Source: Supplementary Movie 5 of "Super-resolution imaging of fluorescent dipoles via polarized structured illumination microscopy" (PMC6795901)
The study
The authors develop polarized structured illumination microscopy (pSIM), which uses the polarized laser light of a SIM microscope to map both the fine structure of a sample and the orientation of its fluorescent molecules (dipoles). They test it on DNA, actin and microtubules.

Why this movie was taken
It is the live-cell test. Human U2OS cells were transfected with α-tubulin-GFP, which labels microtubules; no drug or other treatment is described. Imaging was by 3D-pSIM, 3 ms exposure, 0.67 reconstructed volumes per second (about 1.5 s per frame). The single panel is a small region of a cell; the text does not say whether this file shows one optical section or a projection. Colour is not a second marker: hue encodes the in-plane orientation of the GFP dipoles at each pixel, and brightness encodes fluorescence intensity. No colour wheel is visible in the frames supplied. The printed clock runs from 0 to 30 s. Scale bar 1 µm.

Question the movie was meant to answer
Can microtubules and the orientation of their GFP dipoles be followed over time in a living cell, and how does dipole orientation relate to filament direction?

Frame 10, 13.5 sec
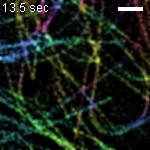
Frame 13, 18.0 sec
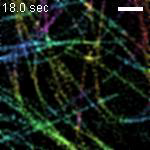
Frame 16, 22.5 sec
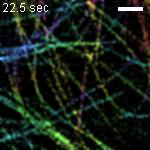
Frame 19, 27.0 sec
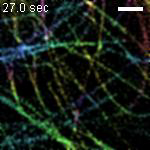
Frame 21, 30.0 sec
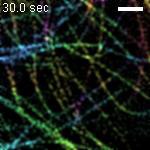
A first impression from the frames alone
A nearly straight tract carries a dipole orientation that its own heading does not predict. Seen: from 16.5 s the tract is a clean, gently arched line. Along it the GFP dipole orientation turns steadily toward the orientation seen elsewhere on strands that descend steeply outward, yet the outer stretch is almost level. The similarly level floor of the old U in frames 13-14 reads very differently. At 16.5 s the change is almost a step, and by 19.5 s it is a gradient. Something similar shows at 1.5 s, when inner and outer parts of the same level tract differ. The notes confine mismatch mainly to steep strands, crossings and the hook, so this persistent case on a shallow, fairly isolated line is not explained. The likeliest cause is orientation signal bleeding in from steep neighbours, because angular information may be resolved less finely than structure. Weaker guesses are a local change in how GFP sits on the lattice, such as from a bound protein or a different lattice twist, or a change of filament within the bundle.

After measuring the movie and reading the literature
Line's odd colour probably comes from its neighbours
One nearly level microtubule line appears to have its fluorescent tags pointing 35-40 degrees away from the expected direction, but the movie's orientation colours are much blurrier than its filaments, so light from neighbouring or hidden steep filaments is the likeliest reason, though not proven for this line.

The decisive test is not available: it needs the raw polarised stacks. The best substitute, simulating perpendicular dipoles on the visible filaments, failed for this line (hue about 176 predicted, 100 observed). The cause below is therefore inferred, at about 80%.

Microtubules carrying GFP on tubulin should show an average dipole at right angles to the filament, because the tube is symmetric (paper). The movie obeys this overall, in line with the printed wheel.

The flagged line breaks the rule. In 10 of 10 frames (12-21) its outer third is level within about 3 degrees (x 80-90), yet reads 32-45 degrees from perpendicular; the inner part is off by 5-24 degrees. Among level ridges this is unusual: 78% of outer-tract pixels miss by over 30 degrees, against 8% elsewhere, and the old U floor is nearly correct. So the observation is real. It is one line in one cell, and not isolated: steep strands, a junction and a shaft lie close by.

Colour in this movie is much smoother than structure. Hue correlation is 0.79 ten pixels (0.4 um) away; filament-predicted hue has 0.14. With each filament's own strip removed, a pixel's error still follows the hue around it, slope 0.73, in 21 of 21 frames (0.60-0.78). Perpendicular-only simulations reach that only at a blur of about 7 pixels, 0.28 um. The tract shares its surroundings' hue. This shows smoothness, not where the hue originates.

The paper offers a mechanism: angular harmonics come from the zeroth, non-super-resolved components (drawn). In Movie 3, isolated level actin exceeds 30 degrees in 0.9% of 3422 pixels; over all directions the figure rises from 3% without neighbours to 11% of 1103 pixels with substantial ones (r 0.51). The 57 most crowded pixels showed no correlation.

What remains open: at 7-pixel blur the tract's blocks are left with 31-51 degrees unexplained, ranks 4, 13 and 16 of 171; 13 blocks in all miss by at least 35 degrees. A fit needs the tract's own weight cut to a fifth. Out-of-section steep filaments, absent from the sectioned intensity but present in the orientation signal, or a tilted weakly polarised stretch, could supply this; neither is seen. An oblique GFP arrangement is not excluded, but symmetry argues against it and similar misfits occur elsewhere (about 4%).

Supplementary Fig. 7 adds only a polarisation factor along another bundle. Verdict: real colour mismatch, probably an orientation-map artefact, low biological interest.

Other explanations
The first two are versions or helpers of the 80%, not competitors with it.

1. Hidden out-of-section steep filaments. For: visible neighbours alone are insufficient; panels are 2D sections of a 0.75 um deep volume. Against: never seen directly; needs z-stack. About 55% as main contributor.

2. Change of filament or axial tilt near x 75-80, giving a weakly polarised stretch that surroundings dominate. For: step-like join at frame 12; low fitted own weight. Against: tilt cannot rotate hue by itself (inference); polarisation factor is not in the movie. About 25% as contributor.

3. Reconstruction or illumination error other than crosstalk (three-angle imbalance, missing harmonics, noise filtering). For: all hues lean towards green-yellow; blur wider than diffraction. Against: a direction-only error would hit inner tract and U floor equally; adding a constant bias did not improve the best fit. About 10%.

4. Motion between polarisation exposures. For: the paper warns of it. Against: same sign in 10 of 10 frames while the line drifts about 4-5 px in total. About 3%.

5. Real oblique GFP arrangement (bound protein, lattice twist). For: persists 15 s; simulation shortfall. Against: averaging round the tube allows only parallel or perpendicular; equally large residuals occur in other blocks (13 of 171). About 4%.

6. Noise. Against: hue coherence R 0.98 on the outer ridge. Under 1%.

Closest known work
Nearest, opened: PMC6795901 (source). Same: orientation from zeroth harmonics, ensemble orientation at intersections. Differs: no report of 35-40 deg offsets along an uncrossed stretch. What is left as new is only this local example and the measured smoothness of hue in one movie.

- PMC7476067 (review, passages read). Same: orientation averaged over a diffraction-limited volume in conventional methods; pSIM limited by ensemble labelling. Differs: lists pSIM at about 100 nm without separating angular from structural resolution.
- PMC8720311 (OLID-SDOM, passages read). Same: signals average within the neighbouring area. Differs: other method.
- PMC9637731 (commentary, passages read). Same: polarisation microscopy is diffraction limited. Differs: treats pSIM as intrinsically super-resolved.
- PMC10406603 (Open-3DSIM, passages read). Same: polarised 3D-SIM, defocus and intensity calibration. Differs: actin; no hue-tangent mismatch in the passages read.

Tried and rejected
Against my reading:
- Fixed-angle simulation from the visible skeleton failed on the outer tract at all blurs; its blocks rank 4, 13 and 16 of 171 at sigma 7, and 8, 10 and 21 at sigma 10.
- In the sigma 7 simulation the tract's surroundings are offset only -4 deg, versus -43 observed.
- Down-weighting the tract is a two-parameter rescue.
- No frame-by-frame covariation with neighbour hue (r 0.01-0.08, n = 10).
- Movie 3: in the most crowded class (57 pixels) error did not correlate with neighbour hue (r -0.05), and the lightest-neighbour class showed no effect (r 0.05).
- Supp. Fig. 2 simulation keeps correct hue on sparse lines.

Dropped or corrected:
- Constant colour bias plus blur did not beat blur alone; the best sigma, 7 px, was the largest tested.
- Tangent-predicted hue of off-tract pixels was scattered beside inner and middle parts; beside the outer part it was about 358-45.
- The first annulus test contained own-filament pixels; repeated with them excluded.
- Movies 1 and 4 viewed, not measured.

